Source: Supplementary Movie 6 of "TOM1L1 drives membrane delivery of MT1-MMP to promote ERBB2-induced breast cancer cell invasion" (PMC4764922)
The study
The authors examine the trafficking adaptor protein TOM1L1 in cells transformed by the ERBB2 oncogene, including its relation to the membrane-bound matrix protease MT1-MMP and to cell invasion.

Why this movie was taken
It compares vesicle movement in live 3T3-neu cells (mouse NIH-3T3 fibroblasts transformed with oncogenic ERBB2) plated on gelatin. Rows, top to bottom: mock (empty virus), TOM1L1 (overexpressed), dGAT (TOM1L1 lacking its GAT domain). Left column: mCherry-MT1-MMP (red) and GFP-Rab7 (green, marks late endosomes/lysosomes); yellow is overlap; a white line is drawn around each cell. Right column: other cells of the same three types, with lysosomes labelled by LysoTracker-Red, shown in white. Confocal imaging, one image every 0.83 s for about 1 min; the printed clock runs from 00:00 to 00:59 (seconds). Each column has a scale bar, but its length is not given for the movie.

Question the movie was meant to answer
How are MT1-MMP/Rab7 vesicles and LysoTracker-labelled lysosomes distributed, and how do they move, in each of the three cell types?

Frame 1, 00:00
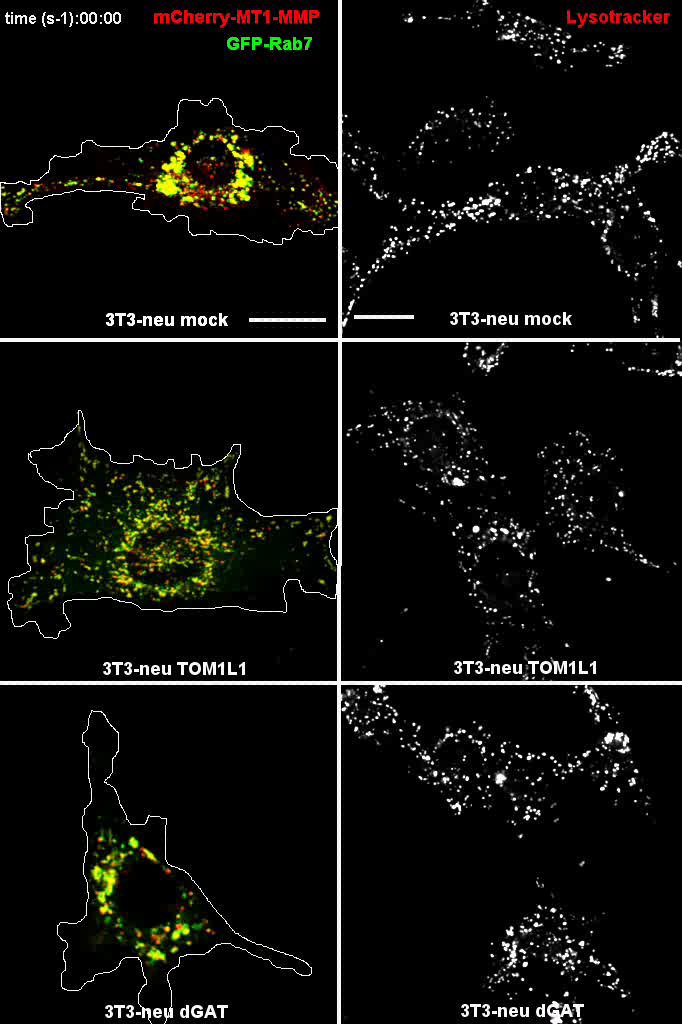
These fibroblasts, transformed by ERBB2, carry the matrix-cutting protease MT1-MMP in their membranes. From other work, MT1-MMP is taken up from the surface into endosomes, and part of the pool in Rab7-positive late endosomes can return to the plasma membrane to degrade matrix at invasive sites. Kinesins generally carry such endosomes outward along microtubules and dynein carries them inward, so their position reflects the balance of motors and tethers. TOM1L1 is an adaptor whose GAT domain, in this protein family, binds ubiquitin and other trafficking partners; the experiment asks whether TOM1L1 shifts that balance and whether it needs GAT to do so.

In the mock cell, most MT1-MMP sits with Rab7 in large, crowded endosomes around the nucleus, with smaller carriers along the extensions. The TOM1L1 cell instead spreads many small, largely double-labelled endosomes through its cytoplasm and into its corners. The dGAT cell keeps its endosomes beside the nucleus, leaving its long protrusions nearly empty, which suggests that dispersal needs GAT, though this is one cell per condition. LysoTracker-loaded acidic compartments differ less clearly: they already line the processes of mock cells, and look finer and dimmer in many TOM1L1 cells. A single frame cannot yet show transport.

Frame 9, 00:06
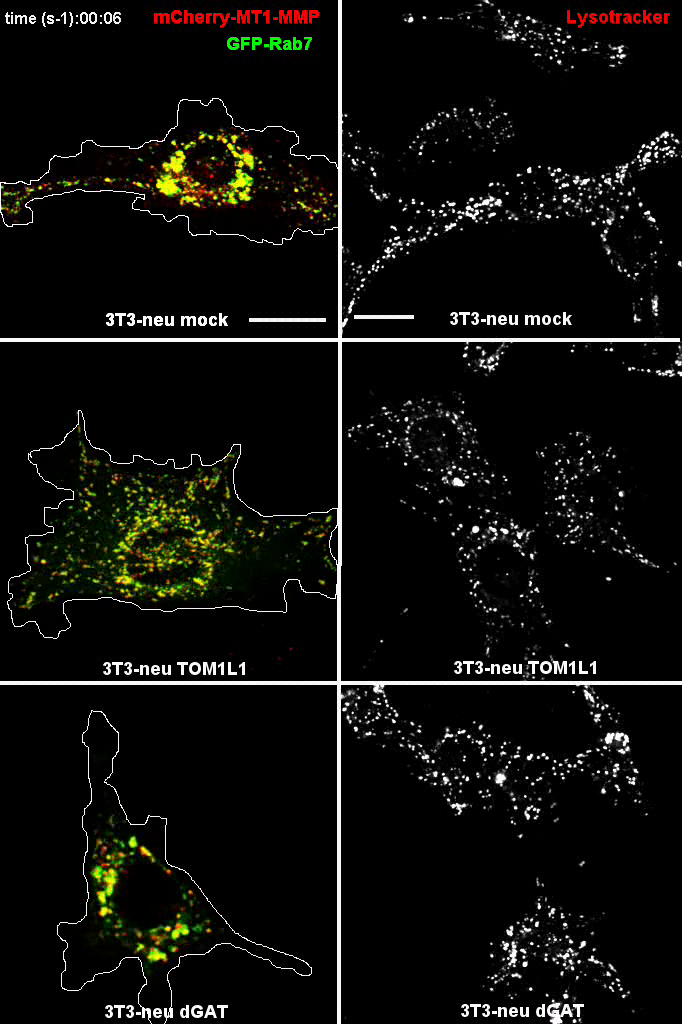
Over these six seconds each cell holds its endosome distribution while individual endosomes move within it. In the TOM1L1 cell, the small MT1-MMP/Rab7 endosomes rearrange locally, but the population moves neither outward nor inward. Its dispersed state was therefore set up before filming and is probably sustained by opposing kinesin and dynein runs, pauses and tethering; simple jostling could explain the smallest shifts.

The large perinuclear endosomes of the mock and dGAT cells largely keep their places, and none visibly enters the long dGAT protrusions. In other cells an ER ubiquitin ligase holds vesicles in such a quiet perinuclear cloud by capturing ubiquitin-binding adaptors, while a peripheral minority moves fast (PMC4930482). The mock cell fits that split: in its broader extension a small double-labelled carrier slides away from the nucleus, and Rab7-positive endosomes lie in a drawn-out row along the extension's axis. Most LysoTracker-loaded compartments stay put in all three conditions, although a few in the TOM1L1 and dGAT cells begin steady slides. So far the cells differ more clearly in endosome position than in how they transport.

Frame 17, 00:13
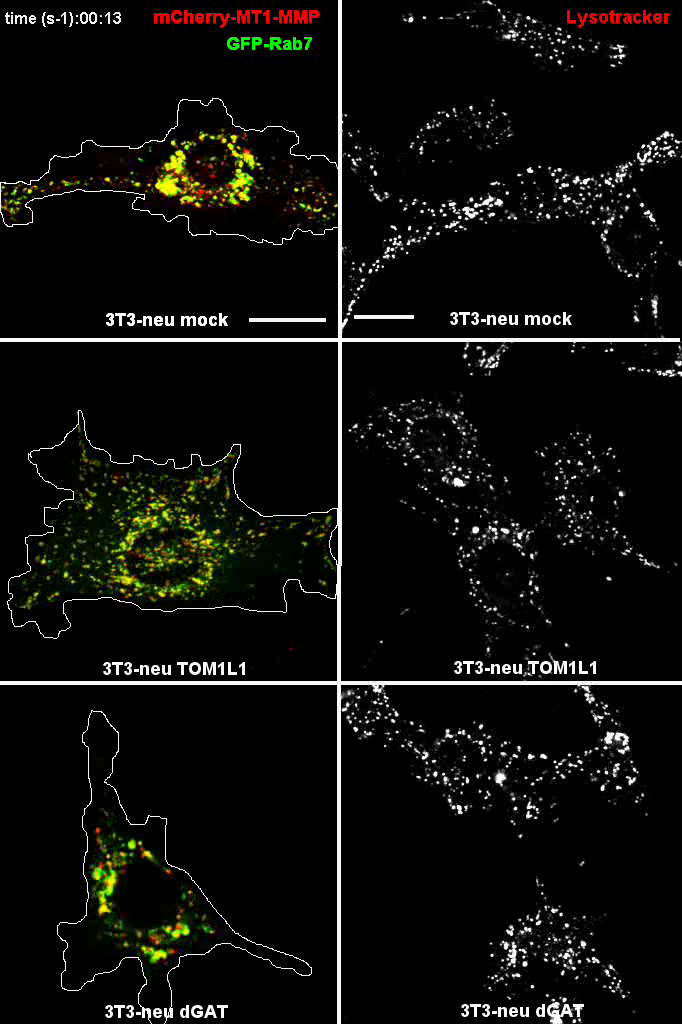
The dGAT cell shows that losing the GAT domain does not stop outward movement. A carrier rich in MT1-MMP but with little visible Rab7 leaves the perinuclear group at about 7 s and travels through successive positions to the base of the upper protrusion by 10 to 11 s, covering roughly a third of a nuclear width, then pauses there through 13 s. Such a continuous run and pause is most simply explained by a motor pulling it along a microtubule. It does not enter the protrusion, and the larger Rab7-positive endosomes stay beside the nucleus.

Directed runs also occur in the other cells. In the TOM1L1 cell, several small carriers slide steadily toward the cell margin, one of them along a peripheral lobe from about 6 s, without changing the overall spread. In the mock cell, a double-labelled carrier moves away from the nucleus along the narrow extension while the perinuclear cluster holds. Most LysoTracker-loaded compartments keep their places, but single ones slide steadily in the mock, TOM1L1 and dGAT fields. All three cell types therefore still move organelles, which favours a difference in retention or motor balance over a transport block in dGAT cells.

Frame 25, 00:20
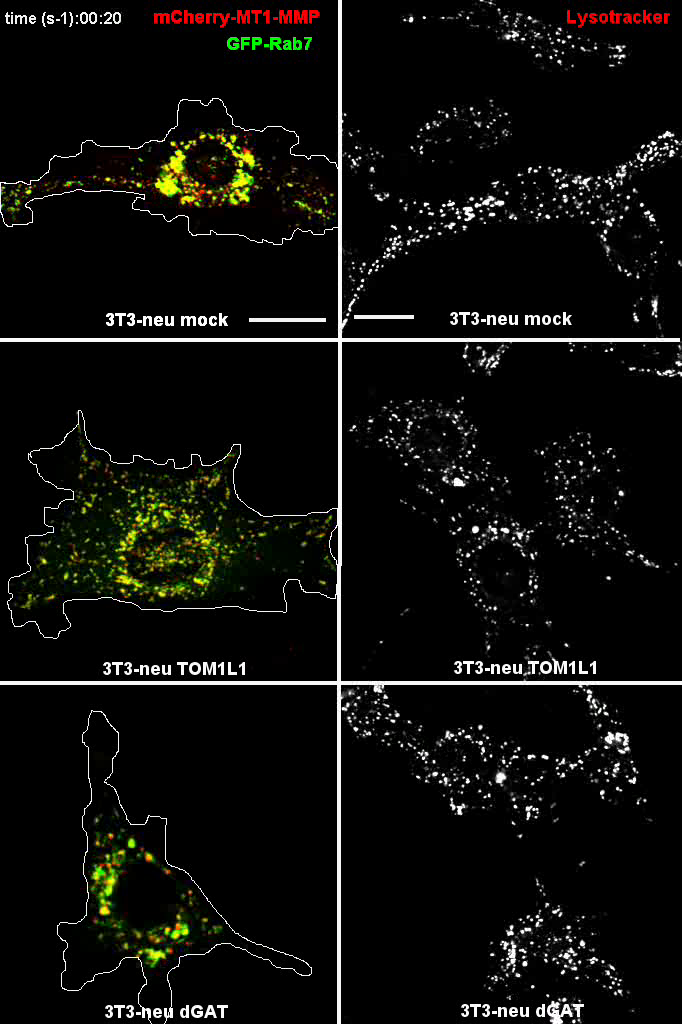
The dGAT cell does not turn the earlier excursion into delivery along its protrusion. The MT1-MMP-rich carrier at the protrusion base stretches at about 14 to 15 s, then backs away from the protrusion and moves sideways toward the nuclear edge, where it is still present at 20 s as a weaker carrier with more visible Rab7. It therefore ran out, paused and retreated within about 13 s, as expected if dynein took over from kinesin. Its gain in Rab7 relative to MT1-MMP could reflect contact with a neighbouring Rab7 endosome, overlap in the focal plane or mCherry bleaching. Outward steps that reverse like this would help keep the protrusion nearly empty.

The TOM1L1 cell keeps its small double-labelled endosomes dispersed; one carrier completes its slide toward the cell margin by about 17 s and pauses. In the mock cell, the carrier in the narrow extension finishes its outward run while the perinuclear cluster holds. Most LysoTracker-loaded compartments jiggle in place, with occasional long slides such as one in a TOM1L1 cell that lasts until about 20 s. Acidic compartments still give no clear sign that TOM1L1 or loss of GAT changes their transport.

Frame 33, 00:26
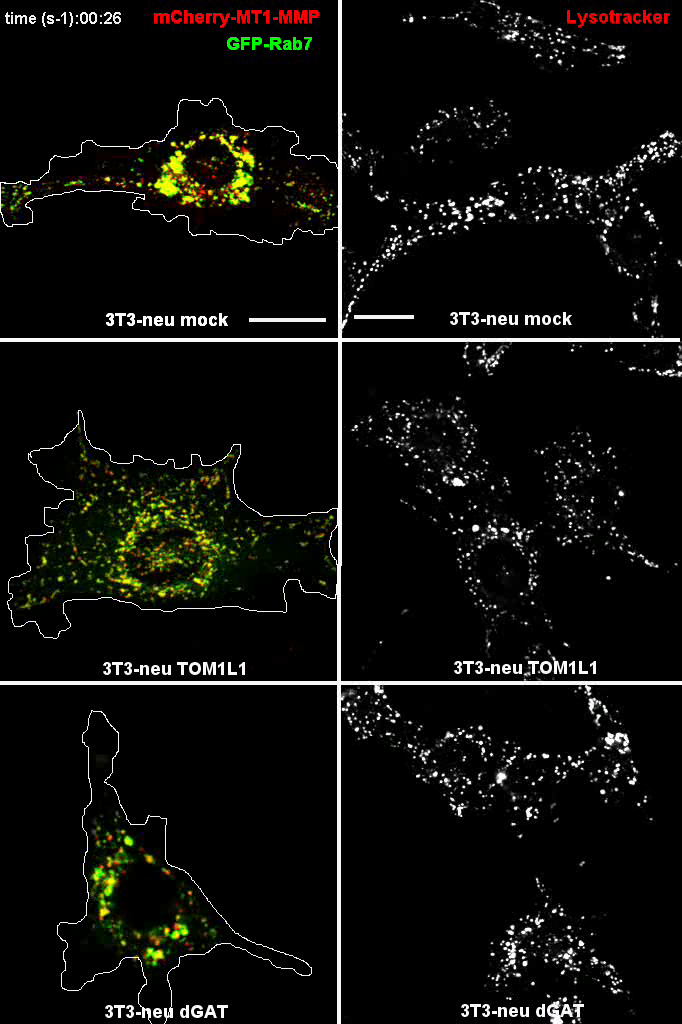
The mock cell continues to move small carriers in its extensions while its perinuclear cluster stays crowded. In the broader extension, a double-labelled carrier that has been creeping away from the nucleus reaches its farthest point at about 24 s and turns back, as a cargo would when kinesin and dynein alternate. Beside it, the Rab7-rich row along the extension's axis persists and looks almost continuous at 26 s, yet it stays in the same place, which fits neighbouring endosomes held along a shared microtubule, or a short tubule, rather than a carrier caught in transit.

The TOM1L1 cell reshuffles small, often elongated endosomes around and over the nucleus; in its thin peripheral cytoplasm, one carrier leaves a resting place at about 22 s and slides toward the nucleus. In the dGAT cell, the large Rab7-rich endosome at the nuclear edge facing the upper protrusion shifts by about half its diameter toward the protrusion, while weak carriers move at the protrusion's base and none visibly enters. Most LysoTracker-loaded compartments hold their places in all three conditions.

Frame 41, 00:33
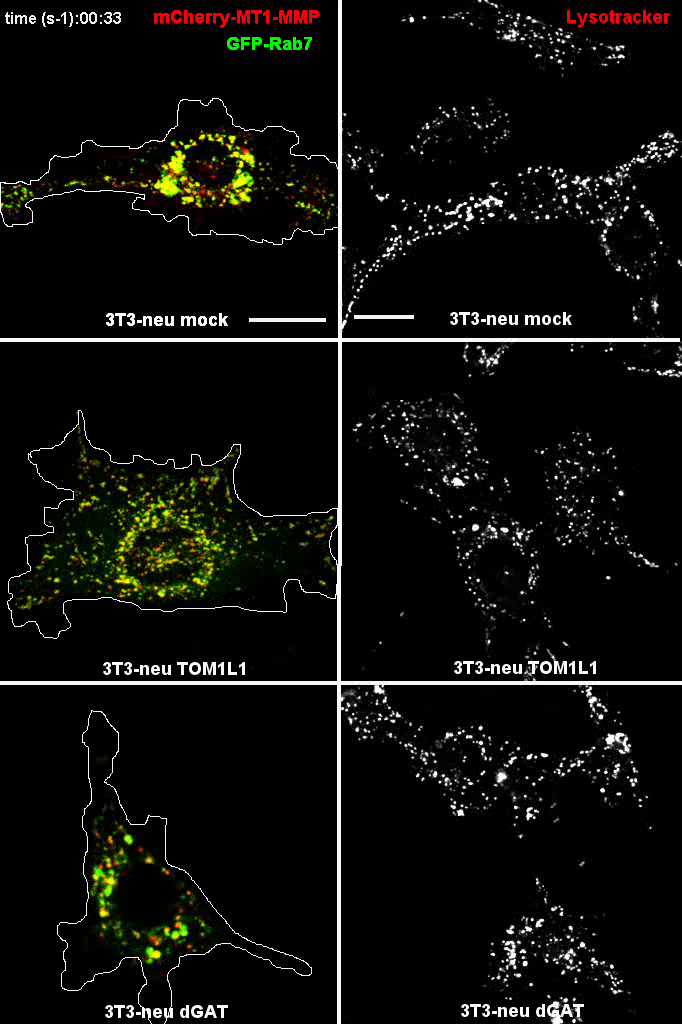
The three cells keep their different endosome layouts through a further seven seconds of two-way traffic. In the TOM1L1 cell, the peripheral carrier finishes its inward slide by about 30 s, after roughly a fifth of a nuclear length, and pauses beside other small endosomes; from about 29 s another carrier starts outward toward the cell margin. Runs in opposing directions, with pauses between them, can renew the local population without net flow, so the perinuclear ring and the scattered peripheral endosomes both persist.

In the mock cell, the carrier that turned back in the broader extension continues toward the nucleus. The Rab7-rich row there looks more beaded by 33 s but keeps its position and overall extent, which favours a standing row of endosomes over a single stable tubule. The dGAT cell keeps its larger endosomes near the nucleus; weak carriers shift at the upper protrusion's base, but none visibly advances along it. Most LysoTracker-loaded compartments stay in place, with an occasional slide, adding no evidence for a difference in lysosome transport.

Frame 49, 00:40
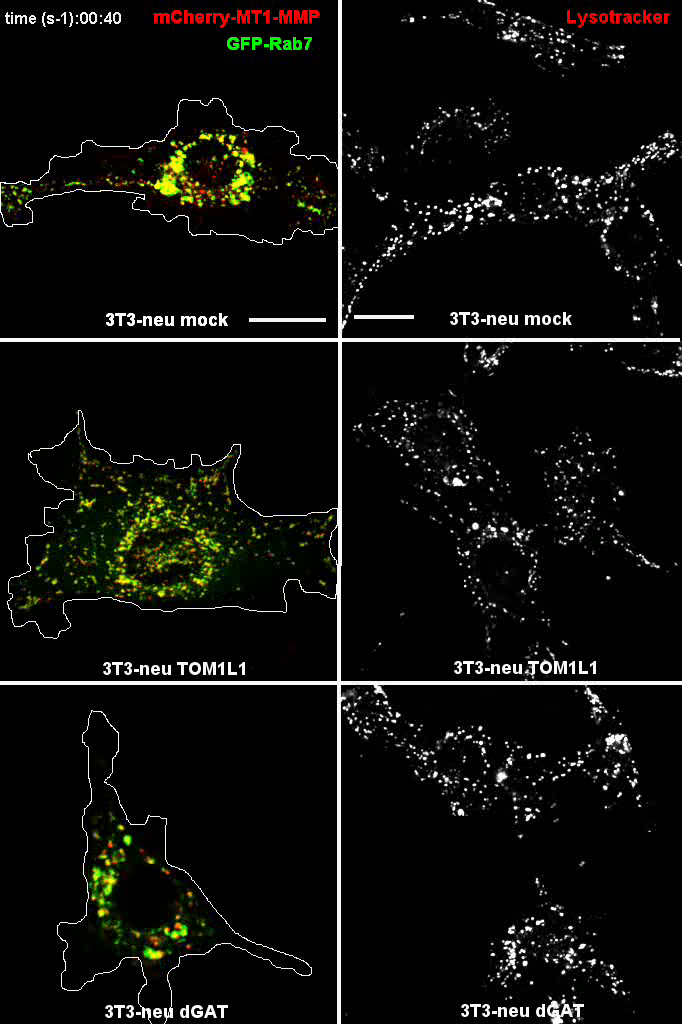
The three cells still hold their endosome layouts at 40 s; opposing transport, tethering or crowding could each keep them steady. The TOM1L1 cell shows the opposing transport directly: the carrier that slid inward and paused now moves back toward the periphery from about 34 s and nearly regains its earlier resting place. Neither the perinuclear ring nor the outlying population visibly gains at the other's expense.

In the dGAT cell, the large Rab7-rich endosome at the nuclear edge facing the upper protrusion stays almost fixed, while smaller MT1-MMP-containing carriers shift beside it. Large endosomes there are probably tethered or held near the nucleus by dynein, and small ones remain mobile but do not advance into the protrusion. In the mock cell, the carrier in the broader extension reverses again and heads away from the nucleus from about 35 s, beside an unmoving row of Rab7-rich endosomes, and the perinuclear cluster holds. Most LysoTracker-loaded compartments jiggle, but one in a dGAT cell leaves its cluster and runs out to the cell's tip in about seven seconds, so acidic compartments can move outward without GAT.

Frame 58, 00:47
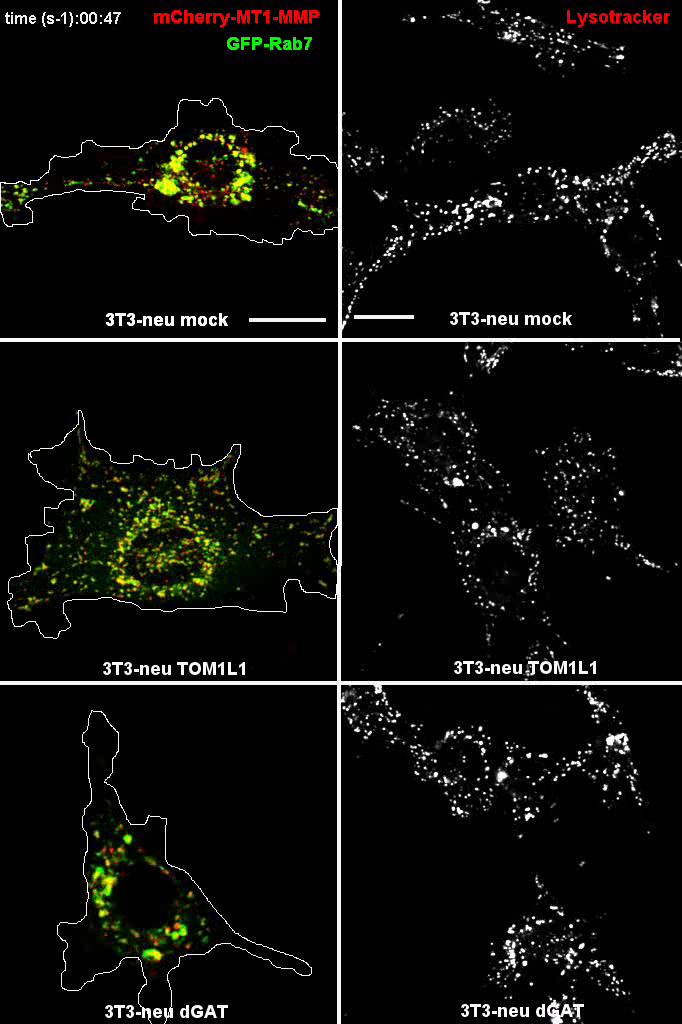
The three cells sustain their endosome layouts through 47 s, with small carriers doing most of the moving. In the mock cell, a double-labelled carrier keeps travelling away from the nucleus through the broader extension. The Rab7-rich row beside it remains at both 40 and 47 s, now as two segments in the same place, which fits endosomes tethered along a shared microtubule track. The large perinuclear endosomes stay crowded.

The dGAT cell keeps its large Rab7-rich endosome fixed at the nuclear edge while smaller, partly MT1-MMP-containing carriers regroup beside it. None visibly advances into the upper protrusion, so local mobility still does not become delivery to the periphery. In the TOM1L1 cell, another small carrier slides steadily outward through the thin peripheral cytoplasm, while the spread as a whole shows no net flow, so opposing motor runs probably balance. LysoTracker-loaded compartments show mainly local shifts, with a steady slide by one in the TOM1L1 field, giving no evidence of a transport difference between conditions.

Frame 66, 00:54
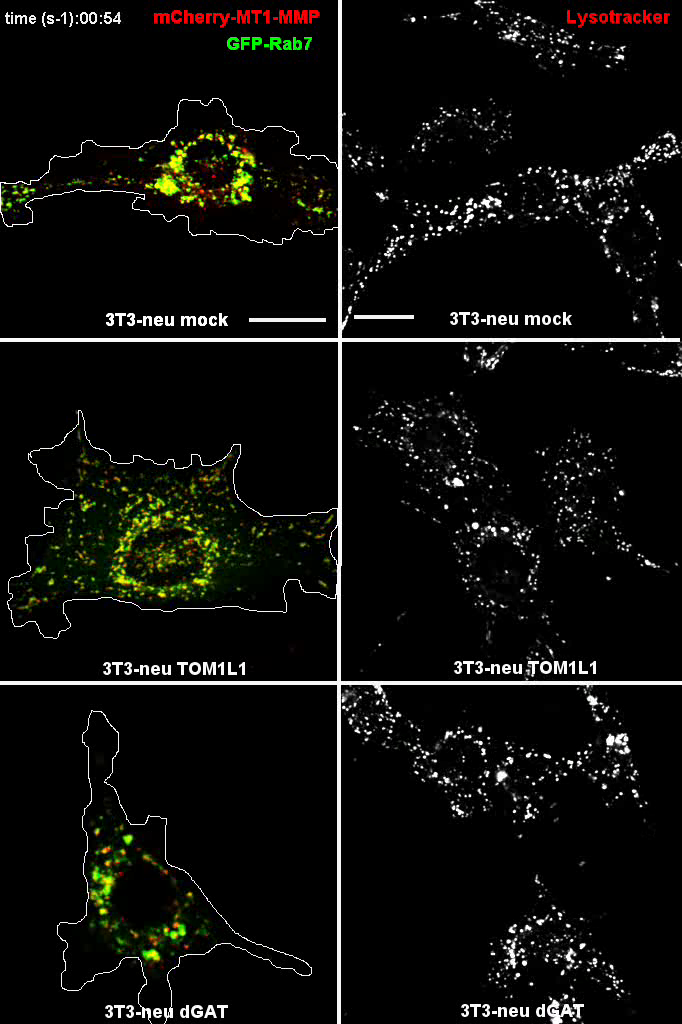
The mock cell shows retrieval toward the nucleus in this interval. A small Rab7-containing carrier where the narrow extension joins the cell body leaves its resting place at about 47 s and moves steadily to the edge of the perinuclear cluster by about 54 s, covering roughly a third of a nuclear width, as dynein-driven return would. The two-segment Rab7-rich row in the broader extension stays where it was, so it has not dispersed.

In the TOM1L1 cell, small MT1-MMP/Rab7 endosomes shift around and over the nucleus, while the perinuclear ring and the outlying population both persist. In the dGAT cell, the large Rab7-rich endosome stays facing the upper protrusion, and next to it along the nuclear edge an MT1-MMP/Rab7 endosome becomes linked to its neighbour by a thin beaded thread, which may be an endosomal tubule or carriers sharing a track. No carrier advances into the protrusion.

The dGAT and mock cells share a mainly perinuclear store of large endosomes. TOM1L1 without GAT therefore probably just fails to disperse them, although the emptier dGAT protrusions leave room for interference with endogenous TOM1L1 or for cell-to-cell variation. Most LysoTracker-loaded compartments shift only locally; one in a mock cell makes a long slide.

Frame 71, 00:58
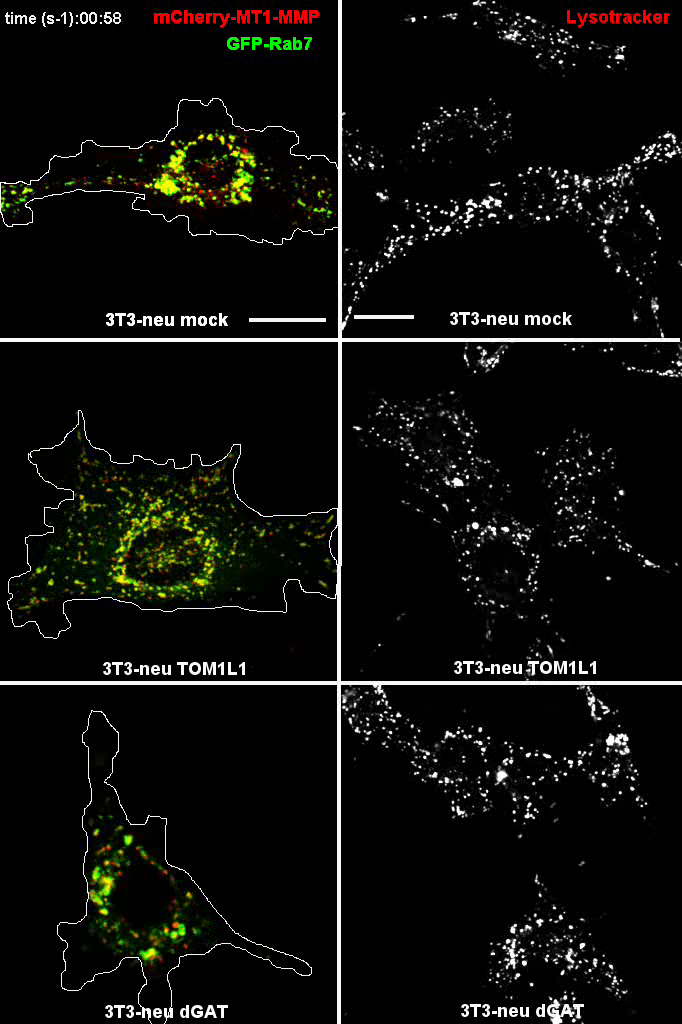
The three cells end this stretch with the endosome layouts they had at the start, so TOM1L1 and GAT probably affect where MT1-MMP/Rab7 endosomes settle over much longer times. From 54 to 58 s, the TOM1L1 cell reshuffles small double-labelled endosomes around and over the nucleus, while its ring and outlying population persist. The dGAT cell keeps its large Rab7-rich endosome at the nuclear edge, and the beaded thread of MT1-MMP and Rab7 beside it persists, while its protrusions stay nearly empty. In the mock cell, carriers in the extensions make only short steps and the perinuclear cluster holds.

Dispersed endosomes would place MT1-MMP nearer potential invasive sites, but no fusion with the plasma membrane or gelatin degradation can be seen here. Most LysoTracker-loaded compartments keep their places in all three conditions, so any TOM1L1 effect on acidic compartments remains unproven.

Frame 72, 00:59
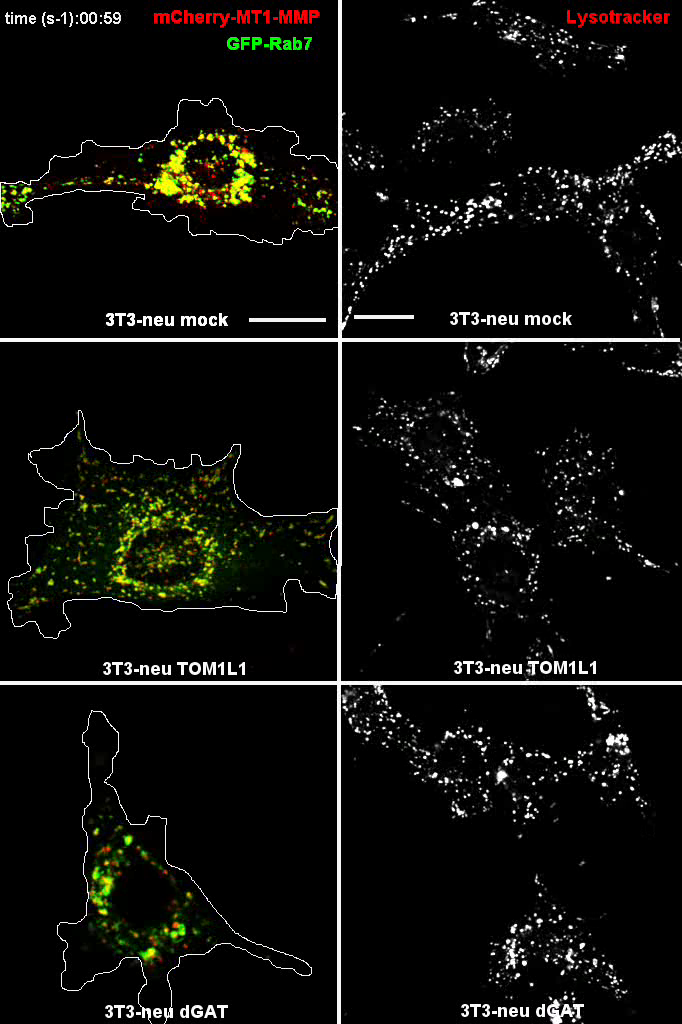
The three cells do not change their endosome layouts in this last second, about one imaging step. The mock cell's MT1-MMP and Rab7 signals brighten together by about a quarter, in the perinuclear cluster and both extensions, while the large endosomes keep their places and the other cells do not brighten at all. A one-step gain across one whole cell is too fast for new synthesis or delivery and most likely reflects a change in display scaling; near-saturated signals also make MT1-MMP/Rab7 overlap look more complete than it may be. Drawn-out Rab7 signals still lie along the axes of the extensions, consistent with endosomes on microtubules.

The TOM1L1 cell keeps its small endosomes dispersed, and the dGAT cell keeps its larger ones near the nucleus with its protrusions nearly empty. LysoTracker-loaded compartments barely shift. The minute therefore supports a difference in MT1-MMP/Rab7 endosome position that may depend on GAT, in one cell each, but shows neither how the dispersed layout arose nor a clear difference in transport speed.

